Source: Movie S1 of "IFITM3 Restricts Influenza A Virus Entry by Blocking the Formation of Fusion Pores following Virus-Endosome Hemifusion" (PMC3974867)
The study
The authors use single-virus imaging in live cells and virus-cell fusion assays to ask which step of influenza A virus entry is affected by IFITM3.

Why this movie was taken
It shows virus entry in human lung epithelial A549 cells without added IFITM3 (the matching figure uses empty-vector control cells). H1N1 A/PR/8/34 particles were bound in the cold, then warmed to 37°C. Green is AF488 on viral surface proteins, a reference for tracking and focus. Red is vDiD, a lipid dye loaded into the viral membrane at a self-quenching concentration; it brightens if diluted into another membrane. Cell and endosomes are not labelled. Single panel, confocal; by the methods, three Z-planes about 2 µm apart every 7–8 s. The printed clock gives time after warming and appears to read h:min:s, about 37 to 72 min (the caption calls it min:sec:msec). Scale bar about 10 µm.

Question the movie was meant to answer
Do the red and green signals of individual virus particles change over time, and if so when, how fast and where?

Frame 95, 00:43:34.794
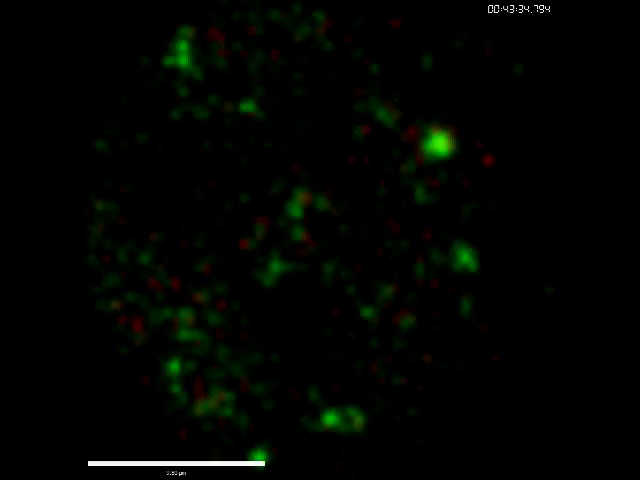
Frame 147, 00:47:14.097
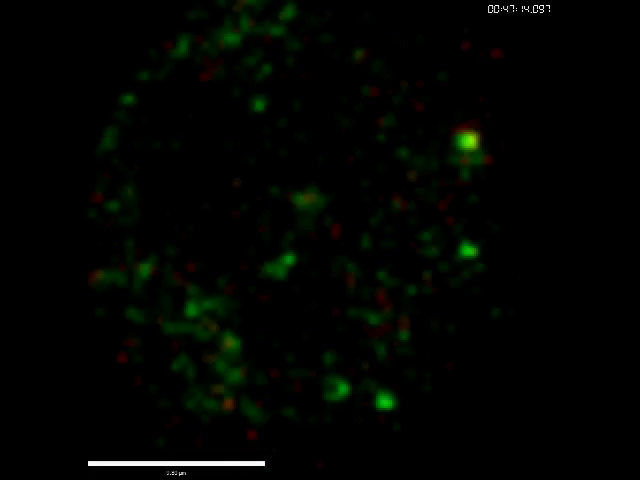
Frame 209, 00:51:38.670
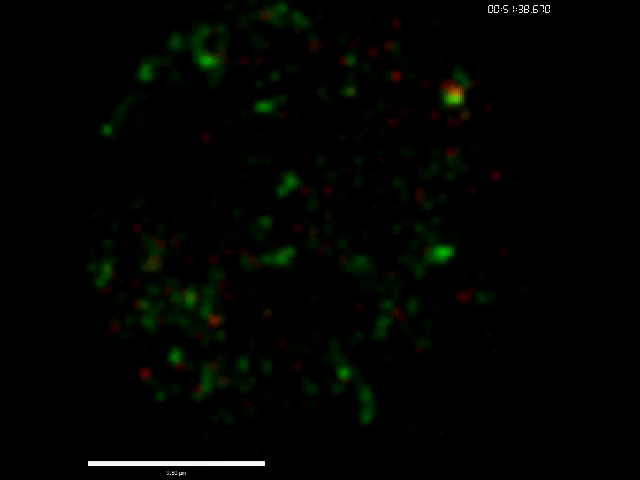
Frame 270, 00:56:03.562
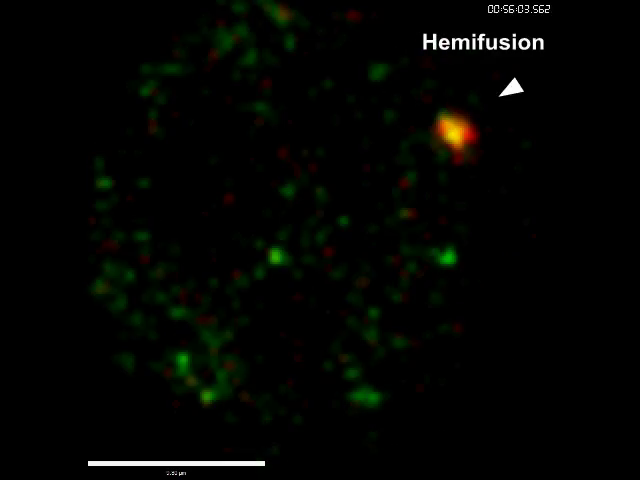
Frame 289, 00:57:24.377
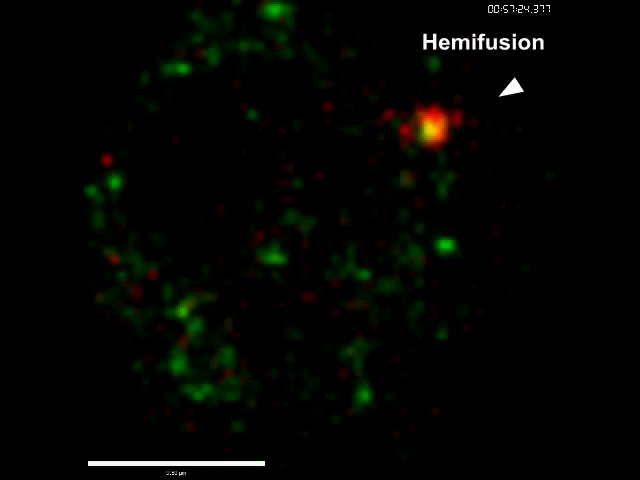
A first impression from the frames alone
Lipid dye is released in two phases, a slow gain over many minutes and then a steep climb. Frames and notes: vDiD on this structure is level until about 44 min, roughly doubles by 52 min, then climbs steeply from about 55 min to near six times by 57.5 min. The authors' hemifusion label appears only at about 54.9 min, so the slow phase falls outside it. Knowledge: a single free hemifusion connection should empty a virion's dye quickly, and stepwise dequenching is reported in these cells (PMC6347298, from the notes). Inference: the slow phase could be a restricted stalk, one particle of a cluster fusing first, spontaneous lipid transfer, or a falling quench state before merger. If it is a restricted stalk, the labelled time is later than true onset.

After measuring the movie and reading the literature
Virus dye brightens gradually, then faster
In one influenza particle the membrane dye begins to brighten minutes before the movie's "Hemifusion" label, but the paper already plots this trace, and a single accelerating rise explains it as well as two separate steps would.

What counts against the claim comes first. Two separate phases of dye release are not shown in any of the 3 dye movies. In the movie in question, one accelerating rise to a plateau fits slightly better than flat-slow-steep in 4 of 4 fits, whatever the aperture. In the other two, flat-slow-steep is never preferred over an accelerating rise, and a single ramp beats it in one of two apertures each. The tests that would reveal a cause, such as blocked fusion or a content marker, cannot be run on these files.

What is seen, in 1 of 1 particle, is that vDiD starts to brighten before the label. Red was flat until about 44 min, then 1.6 times baseline at 48-50 min (95% interval 1.36-1.83), 2.0 times at 51-53 min, 2.5 times just before the label at 54.9 min, and about 6 times by 57-58 min. Green did not rise with it and red elsewhere stayed flat, so focus or display changes are unlikely causes. Red clips after 56 min.

The early stretch is less secure. In the authors' own trace, Fig 2B, red makes small bumps at 44-50 min and is back at baseline at 50 min, where the movie still gives 1.57 times. Both agree on a sustained rise from about 50 min. That the label is later than onset is true of the movie, but the authors set onset by a two-line fit; a single-ramp fit here gives about 51.5 min.

The cause is untested. Likeliest, about 40%, is a fusion connection that first restricts lipid flow and gradually widens. Several virions fusing in turn is close behind: this is the brightest green spot, its outline changes, and green falls about 20% as red begins to rise. Repeated fusion with intralumenal vesicles also remains.

The paper plots this trace and says that slow dequenching is typical and must reflect impaired lipid movement. Four of five further example traces in Figs S3 and S8 creep or step; the control-A549 one is abrupt. The nearest other paper opened, PMC6347298, reports a biphasic trace in an IFITM3-positive compartment with the same explanation. Little is left as new: one control-cell particle whose rise begins before a movie label. Interest is low.

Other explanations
(a) Several virions in one endosome fusing in turn, about 30%. For: brightest AF488 spot in the field (about 95 against 63 for the next at 38-44 min), changing green outline with arms at 44.3-44.7 min, green drop of about 20%. Against: 1.5-2x brightness is not decisive and focus can change green. (b) Repeated fusion with intralumenal vesicles (Pathway 3, Fig 8), about 15%; not separable here. (c) Spontaneous dye transfer or a falling quench state, about 10%. For: weak gain at 44-50 min. Against: other green spots stay dark (median red about 0-2 at 38-55 min), a weak test because they start dark. (d) Display, projection or tracking effect for the 44-50 min part, about 5%: Fig 2B returns to baseline at 50 min while the movie does not.

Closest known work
PMC3974867 (source, opened): same particle plotted, slow dequenching discussed; not divided into phases. PMC6347298 (opened): one biphasic IAV dye trace from an IFITM3-positive compartment in A549 cells (S2 Fig; text and caption read, figure not seen), with the restrictive-hemifusion-to-pore or transient pore closure interpretation; differs in dye (SP-DiI18) and IFITM3. PMC3578201 (opened): single virions on planar bilayers, hemifusion seen as a spike in fluorescence; contrasting case. PMC13098200 (search opening only): electron tomography of arrested intermediates. What is left as new: only that one control-cell trace starts to rise before the movie's label.

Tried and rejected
First tracker followed a neighbouring green spot; discarded and replaced. Green/red centroid offset as a test for a separate red source: 2-4 px throughout, uninformative. Three-ramp model: no gain (BIC 261 against 255). My earlier statements that S2 and S3 repeat the pattern and that a four-minute slow phase is firm are withdrawn after model comparison. Five literature searches gave no closer report than the two papers from the same group.

